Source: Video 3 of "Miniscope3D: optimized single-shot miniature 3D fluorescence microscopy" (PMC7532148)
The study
The authors build a miniature fluorescence microscope in which a mask of many tiny lenses of differing focal lengths turns each point in a volume into a pattern of spots on a 2D camera. A computer then estimates the 3D volume from each single camera frame.

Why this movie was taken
It is a test on live, moving samples: freely swimming tardigrades (species not given) stained with SYBR green, a fluorescent nucleic-acid dye. Left at the start: raw camera data, in grey; spots there are overlapping optical copies, not a direct picture of the animal. Right: computed 3D reconstruction in a wire-frame box, in a black-purple-orange-white colour scale (apparently brightness; no key). The layout changes: the last frame has two boxes and no raw data, apparently two viewing angles of one volume. Recorded at up to 40 frames per second; playback speed not stated. The microscope's volume is about 900 × 700 × 390 µm; no scale bar or clock is visible. Videos 2 to 6 share one caption; the number comes from the file label.

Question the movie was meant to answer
How do freely swimming, stained animals appear over time when each volume is computed from one camera frame?

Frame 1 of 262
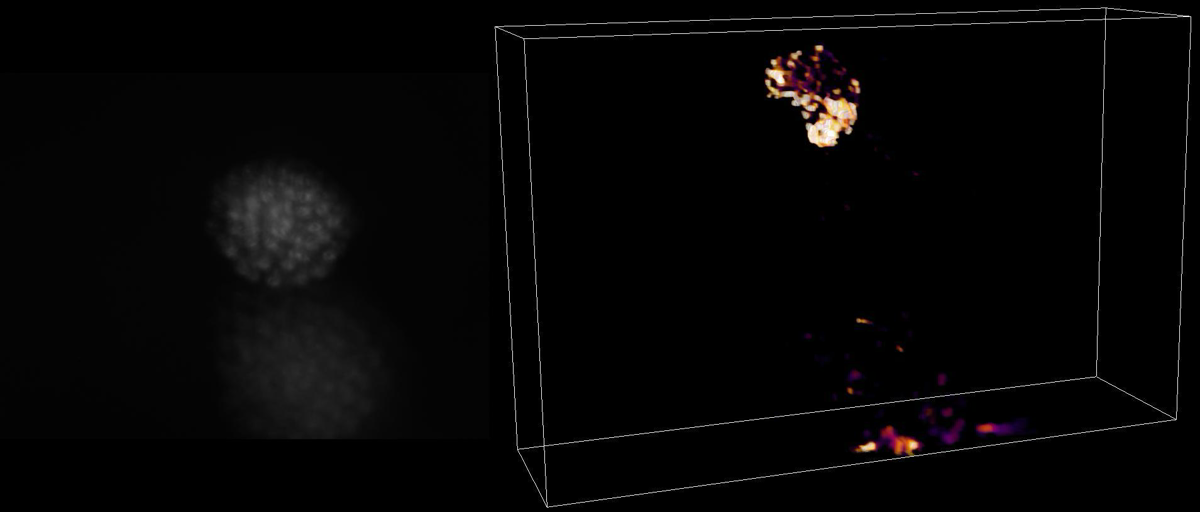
Tardigrades are microscopic animals with a brain, a gut, muscles and four pairs of clawed legs, packed into a flexible cuticle. In tardigrades generally, the fluid-filled body cavity acts as a hydrostatic skeleton, and muscles pulling on the cuticle bend the body and work the legs. Most species walk, so an animal suspended in water mainly paddles and twists. SYBR green binds nucleic acids, so stained nuclei should dominate the signal, in epidermis, gut, gonad and the storage cells drifting in the cavity; algal food or attached microbes could also stain. The movie tests whether this moving, deforming body can be followed in 3D from single exposures.

One animal, or part of one, probably accounts for the compact cluster near the top of the volume. Its many separate bright points fit nuclei or small groups of cells, and they crowd together at the lower end, perhaps where tissue or stained gut contents are dense. No legs or head can be identified, so its orientation is unknown. A second source, possibly another animal or debris, may lie deeper or shallower: the raw data hold a second, blurrier group of copies, and weak signal lies near the box floor, though reconstruction error could add to it. A single frame cannot show movement.

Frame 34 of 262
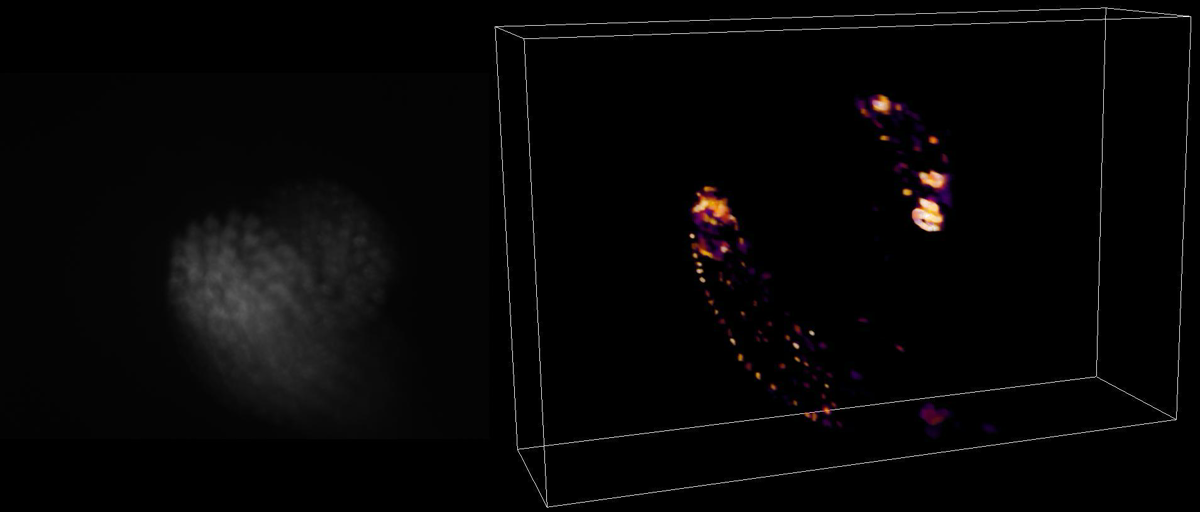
The first tardigrade opens from a compact curl into a long, shallow arc by about frame 23, then bends slightly again by frame 34. In tardigrades, body-wall muscles shortening on one side and relaxing on the other, against the pressurised body cavity, would produce such bending. Rotation toward a side view could also account for some of the apparent lengthening. Its two dense clumps stay together at the same end throughout, so they are probably fixed anatomy or stained gut contents; algal food, which fluoresces by itself in tardigrade guts [PMC11946113], could add to their brightness.

A second elongated body, almost certainly another tardigrade, enters from below with its densely stained end leading. That end flickers at the volume's floor through frames 3–9, almost vanishing at 4 and 6–7, and then rises steadily from 10 onward. This makes debris an unlikely source for the main lower signal in the first frame. By frames 29–34 its trunk resolves into separate points, some in an evenly spaced row along the outer curve. They are probably epidermal nuclei, since cells in a single sheet under the cuticle would be spaced like this, though storage cells, which float free in the cavity, are possible. Paddling, bending or drift could have carried it in; no legs are resolved.

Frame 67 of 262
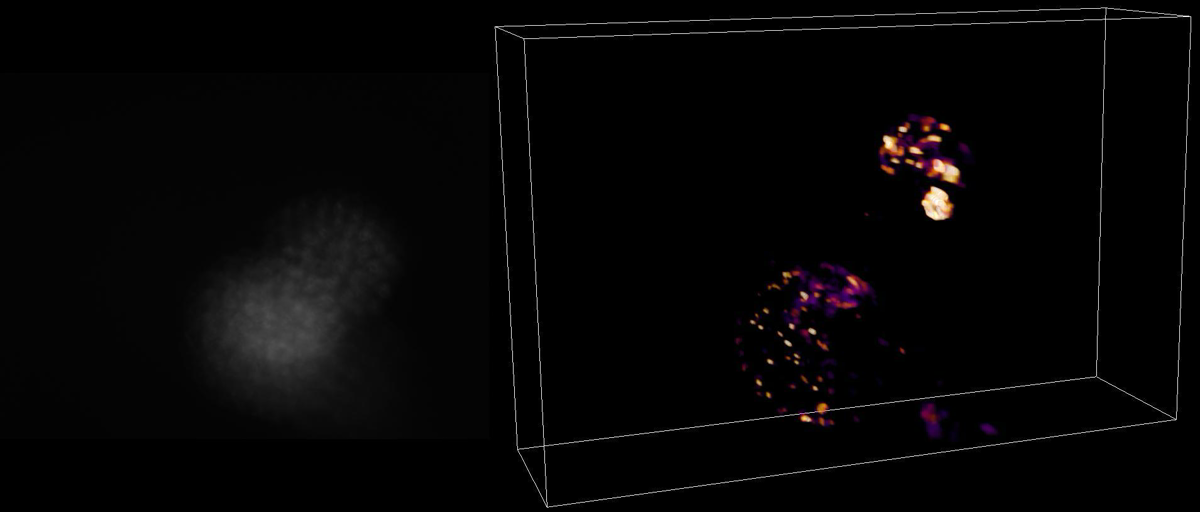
The second tardigrade is sweeping its densely stained end while the far end of its visible trunk hardly moves. The dense end draws back by frame 39, re-extends by 45, arcs toward the first animal through 56, then shortens and folds inward by 67. Alternating contraction of body-wall muscles on opposite sides probably drives this, with rotation in depth adding to the shortening. The rear may be held by the hind claws, as tardigrades often do, but the steady end could instead be the limit of the imaged volume. The regular outer row of points follows the bend at frames 51–56, favouring epidermal nuclei over free-floating storage cells.

The first animal straightens by frame 39, then curls its opposite end toward its two dense clumps by 67. The animals come close near frame 56, but contact is not evident. The weak floor signal stays put, so it is probably debris or residual reconstruction error rather than part of either moving body.

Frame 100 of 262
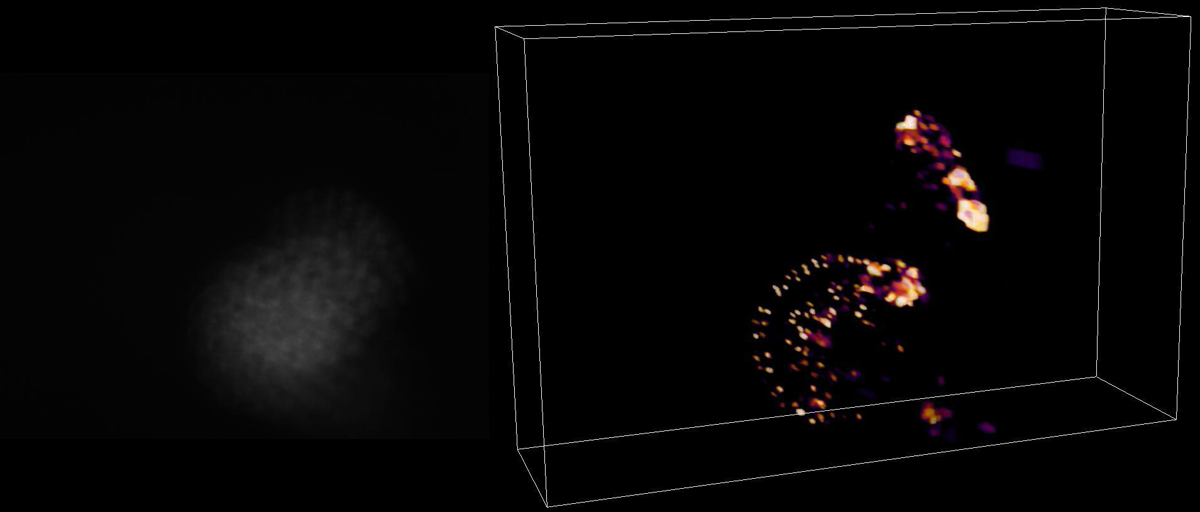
The second tardigrade flicks its densely stained end across the top of its curl, then holds the curl and finally springs it open. The end smears out at frames 69–70, broadening upward, and by 72–73 has regathered, tucked against the trunk. It stays there with little change until about 86, swings out in a few frames by 90 and settles into an open C by 95–100, while the rear of the visible trunk barely shifts. Body-wall muscles on the concave side probably shorten to hold the curl, then relax as those opposite shorten, with internal fluid pressure helping the trunk re-extend. The outer points keep an even row around the bend, as expected of epidermal nuclei carried with the body wall.

The dense end resolves into many closely packed points, favouring crowded nuclei over a mass of food. It could be the head, where tardigrades pack brain cells around the mouthparts (about 200 brain nuclei in one species [PMC3596308]), but no mouthparts or eyes confirm this. Its dimness at frame 67 reversed too quickly for restaining, so depth or reconstruction is the likelier cause.

The first animal stays hooked until about 86, then lengthens and looks straight by 96–100. Its trunk also narrows abruptly at about 96, so rolling probably accounts for part of the straightening. Its two clumps keep roughly the same spacing, supporting fixed anatomy, though a retained gut mass remains possible.

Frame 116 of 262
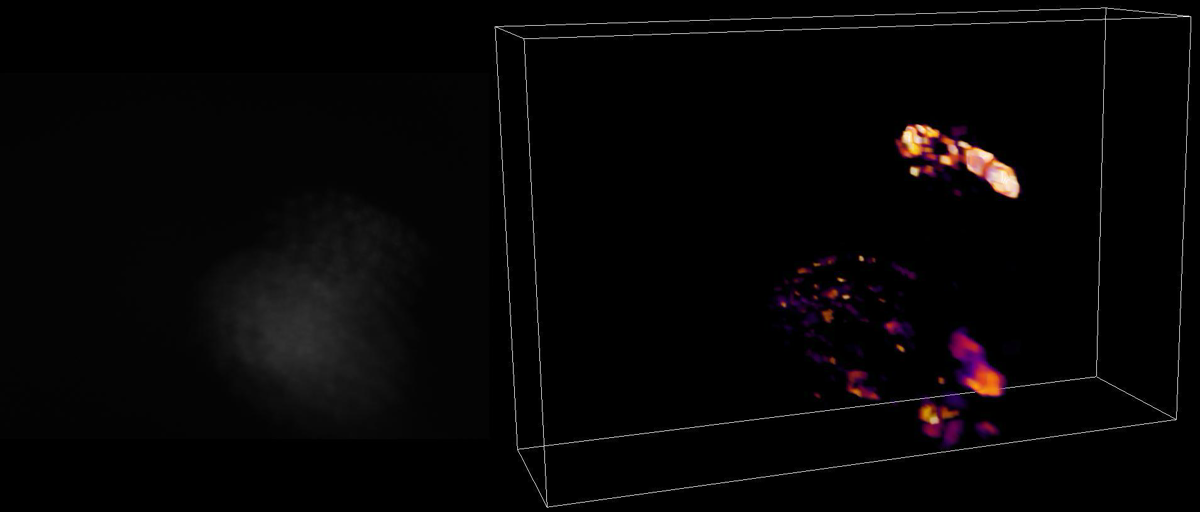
The second tardigrade reaches with its densely stained end, then reverses into a strong curl. It keeps an open C until frame 105, extends toward the first animal by 108–111, swings back by 113, and by 116 the dense end has probably folded down near the box floor. Nothing remains at its former position, so a newly arrived animal is less likely. Body-wall muscles on the outer side probably drive the reach, and those on the opposite side the curl, with the pressurised body fluid transmitting the force. This wide sweeping suits a searching head, but does not prove one.

The trunk, steady until 111, now shifts and foreshortens too, so its rear is not rigidly fixed, though it may still be gripping. Its nuclei look dim and smeared, more likely from fast movement or depth change than lost dye.

The first animal swings its clumped end outward into a flatter arc. A gap remains at closest approach, so a response to touch is not demonstrated.

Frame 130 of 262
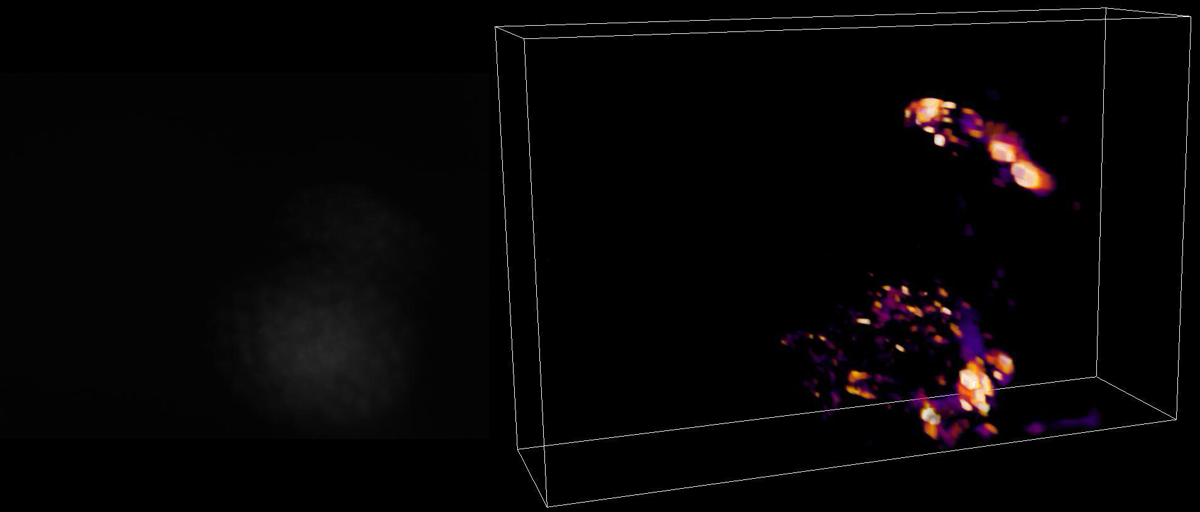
The second tardigrade finishes its curl and then holds it. Its densely stained end is a streak at the box floor at frame 117, a dim smear above it at 118–119 and only scattered traces at 120–121; it is back near the floor by 122, sharpens into a few bright clumps by 124 and stays there through 130. Staining cannot plausibly vanish and return this fast, so the end probably moved quickly or passed through a poorly reconstructed depth. In the raw data the glow on its side has fallen by nearly half by 121, most of it since 115, and then stays low without a further steep fall. That step fits tissue turning away or leaving the well-imaged range better than fading dye. A dim band now links the end to the trunk, strengthening the case for one folded body rather than a new arrival. The trunk's arch settles lower and its nuclei sharpen again, as expected if movement slowed. Sustained shortening of body-wall muscles on the concave side could hold this posture.

The first animal bends slightly at 118, then stretches and tilts by 125–130, its clumped end swinging outward. Its two clumps keep similar spacing as the body lengthens, suggesting discrete internal structures, perhaps gut contents or large gonad cells; rotation could explain part of the lengthening.

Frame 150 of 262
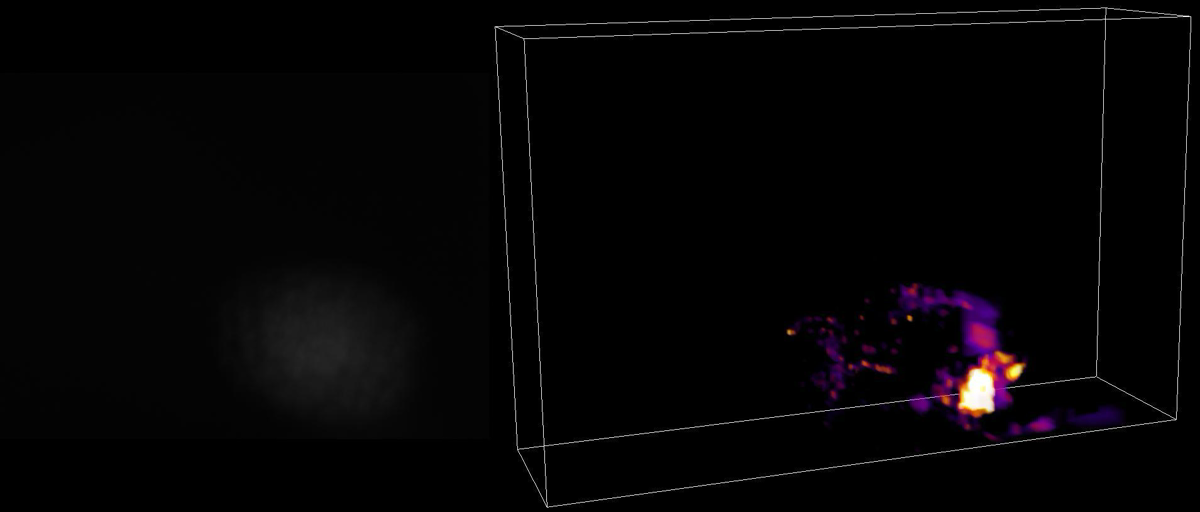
The first tardigrade leaves the imaged volume. It stretches through frames 133–137, its less clumped end moving up and away while the two clumps stay paired. The whole body then shifts toward the side wall by 140, and only a faint trace remains at the edge by 143. Its glow also dwindles to nothing in the raw data over the same frames, so this is a real departure rather than a reconstruction failure. Extension of the trunk against its body fluid, with paddling or drift, probably carried it out; no legs are resolved. Its small nuclei are lost before the clumps, as expected if weaker signals fail first near the volume's limits.

The second tardigrade keeps its curl, but its densely stained end changes from separate clumps into one compact bright mass by about 145–150. Muscles may be drawing that end in, or rotation may be stacking its nuclei in depth. The trunk's nuclei fade and blur together at 150, but the small stationary points beside the animal fade in the same frame while the raw glow does not. The fade is therefore probably a reconstruction failure and says little about the animal, although the raw pattern does shift slightly, so some movement is likely.

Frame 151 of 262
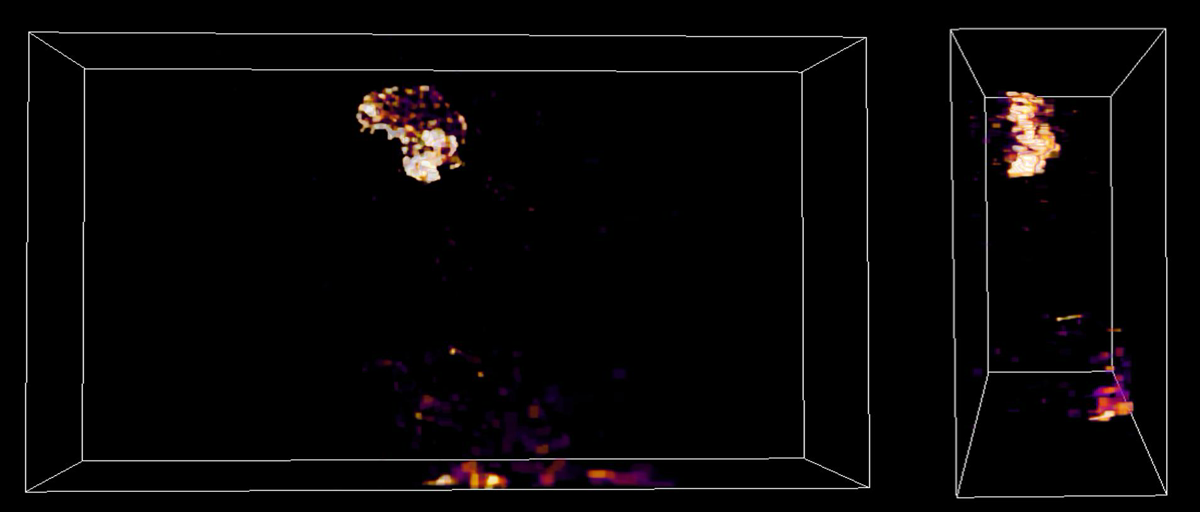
The first tardigrade has not suddenly returned and curled up. Its hooked posture, with dense tissue at the lower end and weak signal near the floor, matches the start of the recording, so the movie has probably restarted in two viewing angles. The jump from the previous frame therefore says nothing about behaviour.

The added angle shows how the animal occupies depth. Its hook is broad in one view but a fairly narrow column in the other, so the trunk probably curls mostly within one plane, as expected if body-wall muscles shorten along one side. Small points, probably nuclei, are scattered through the arch, while the dense clumps lie at one end in both views.

The lower signal, probably the second tardigrade at the volume's edge, lies at a different depth. The animals' later approach could thus partly be overlap along the line of sight, further weakening any case for contact. Short streaks there are probably points stretched by poorer depth resolution, not fibres.

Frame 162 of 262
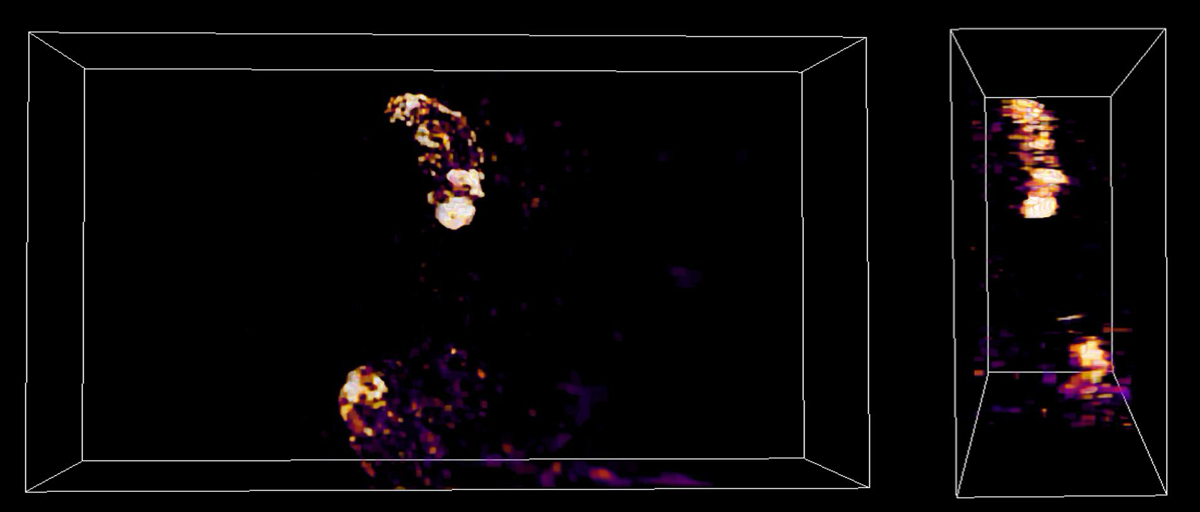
The first tardigrade uncurls, its two-clump end swinging away from the other end until the hook becomes a longer, shallow arc by frame 162. This appears to replay the opening already described, but the second angle adds something: the trunk lengthens while its spread in depth hardly narrows. That favours real unbending over rotation alone, probably as body-wall muscles on the inner side relax, those opposite shorten, and body-fluid pressure helps straighten the trunk.

The second tardigrade's densely stained end shifts along the volume's edge, nearly vanishes at 157, then returns at 158 and rises quickly through 160–162. It probably dipped outside the imaged volume before reaching in, by bending or paddling. Its smear at 160 resolves into crowded points by 162, probably nuclei, and it remains at a different depth from its neighbour.

Two small points nearby, and the short streak in the side view, stay fixed as this body moves, so I now think they are debris or reconstruction error rather than its nuclei.

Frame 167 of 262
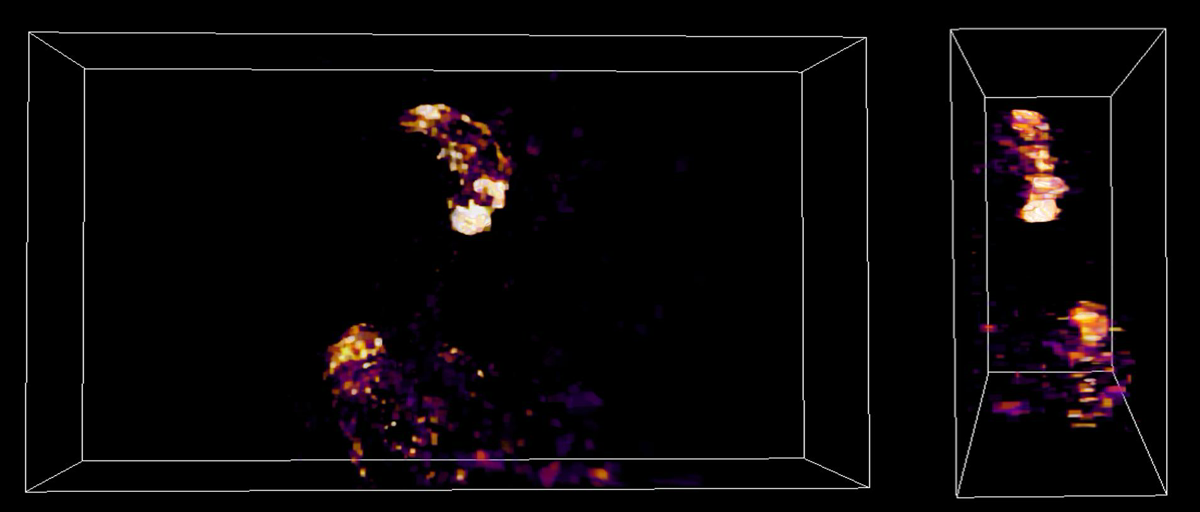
The second tardigrade pushes further into the volume, its densely stained end leading and more of its trunk following, which agrees with the entry described earlier. Points behind that end appear at 163, nearly vanish at 165 and return at 166–167, so a fast movement probably smeared them. In the side view the body lengthens upward at much the same depth. Extension of the trunk against its body fluid or paddling could drive this; no legs are resolved. The dense end often looks like a bright rim around a dimmer middle (164, 166), as expected if nuclei are concentrated in the outer tissue, though reconstruction could mimic this. The two fixed points nearby still do not follow the body, supporting debris or error.

The first tardigrade straightens slightly through 163–164, then bends again as its terminal clump swings inward by 165–166. The second clump lies on the outer side of that bend, so the clumps seem to be carried by a flexing trunk, probably through one-sided muscle shortening.

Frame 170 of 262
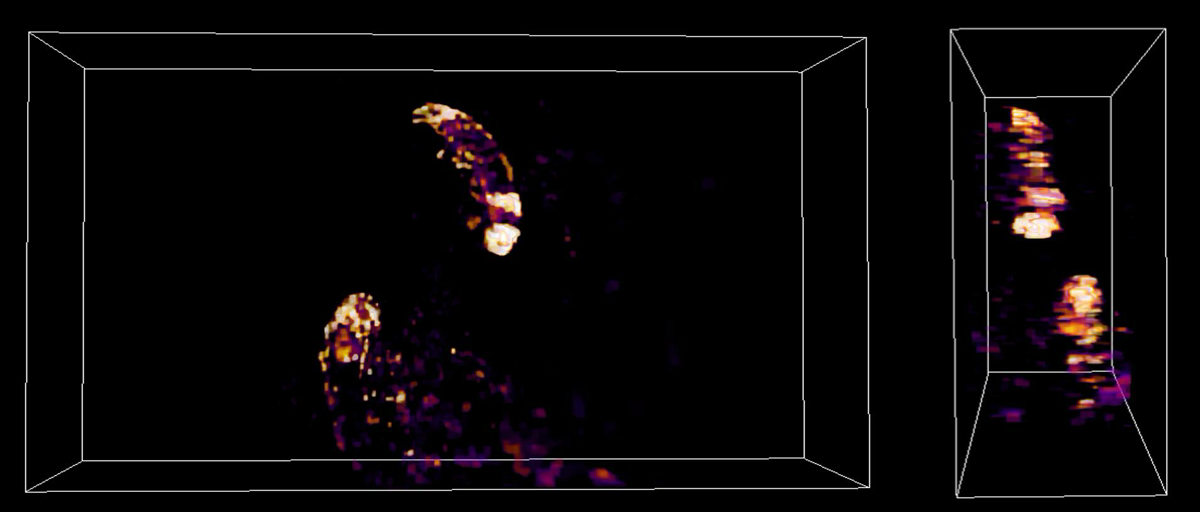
The first tardigrade straightens its two-clump end. The terminal clump swings outward step by step until it lies nearly in line with the second clump by frames 169–170, turning the bent trunk into a smoother, longer arc. Body-wall muscles on the inner side probably relax while body-fluid pressure and the opposite muscles extend the trunk. The clumps pivot with similar spacing and their depth hardly changes, as expected of separate structures carried by a bending body.

The second tardigrade keeps extending toward its neighbour, at a different depth. Its dense end smears through 168–169, then sharpens at 170 into a cap of separate points, with rows running back along both flanks, so movement probably slowed. This layout strengthens the case for nuclei in an outer epidermal layer. A brighter patch inside, behind the cap, could be pharynx or gut tissue if this end is the head, but no mouthparts confirm that.

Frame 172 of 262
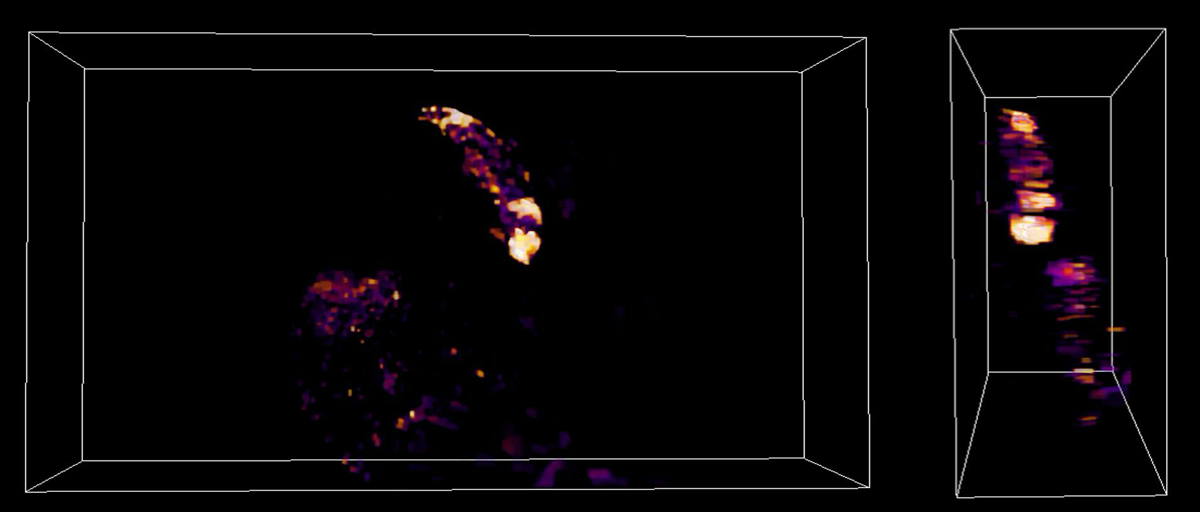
The second tardigrade throws its densely stained end sideways faster than the microscope can record it cleanly. The sharp cap of nuclei tilts toward the first animal at frame 171. By 172 it has become a dim, broad smear, wider than the end itself, and the rows along the flanks have broken up. Nuclei cannot lose stain that quickly, so their light was probably spread out by motion during the exposure. In the side view this end also rises and shifts slightly toward its neighbour's depth, so the swing is not purely sideways. Quick one-sided shortening of body-wall muscles is the likeliest cause, though rolling could contribute.

The first tardigrade keeps unbending more slowly. Its paired clumps swing outward together with little change in spacing, leaving most of the trunk nearly straight while the opposite end stays hooked. Different trunk regions therefore bend independently, as expected from segmentally arranged muscles. A faint patch beside the clumps moves with them and could be a leg, but it is too poorly resolved to identify.

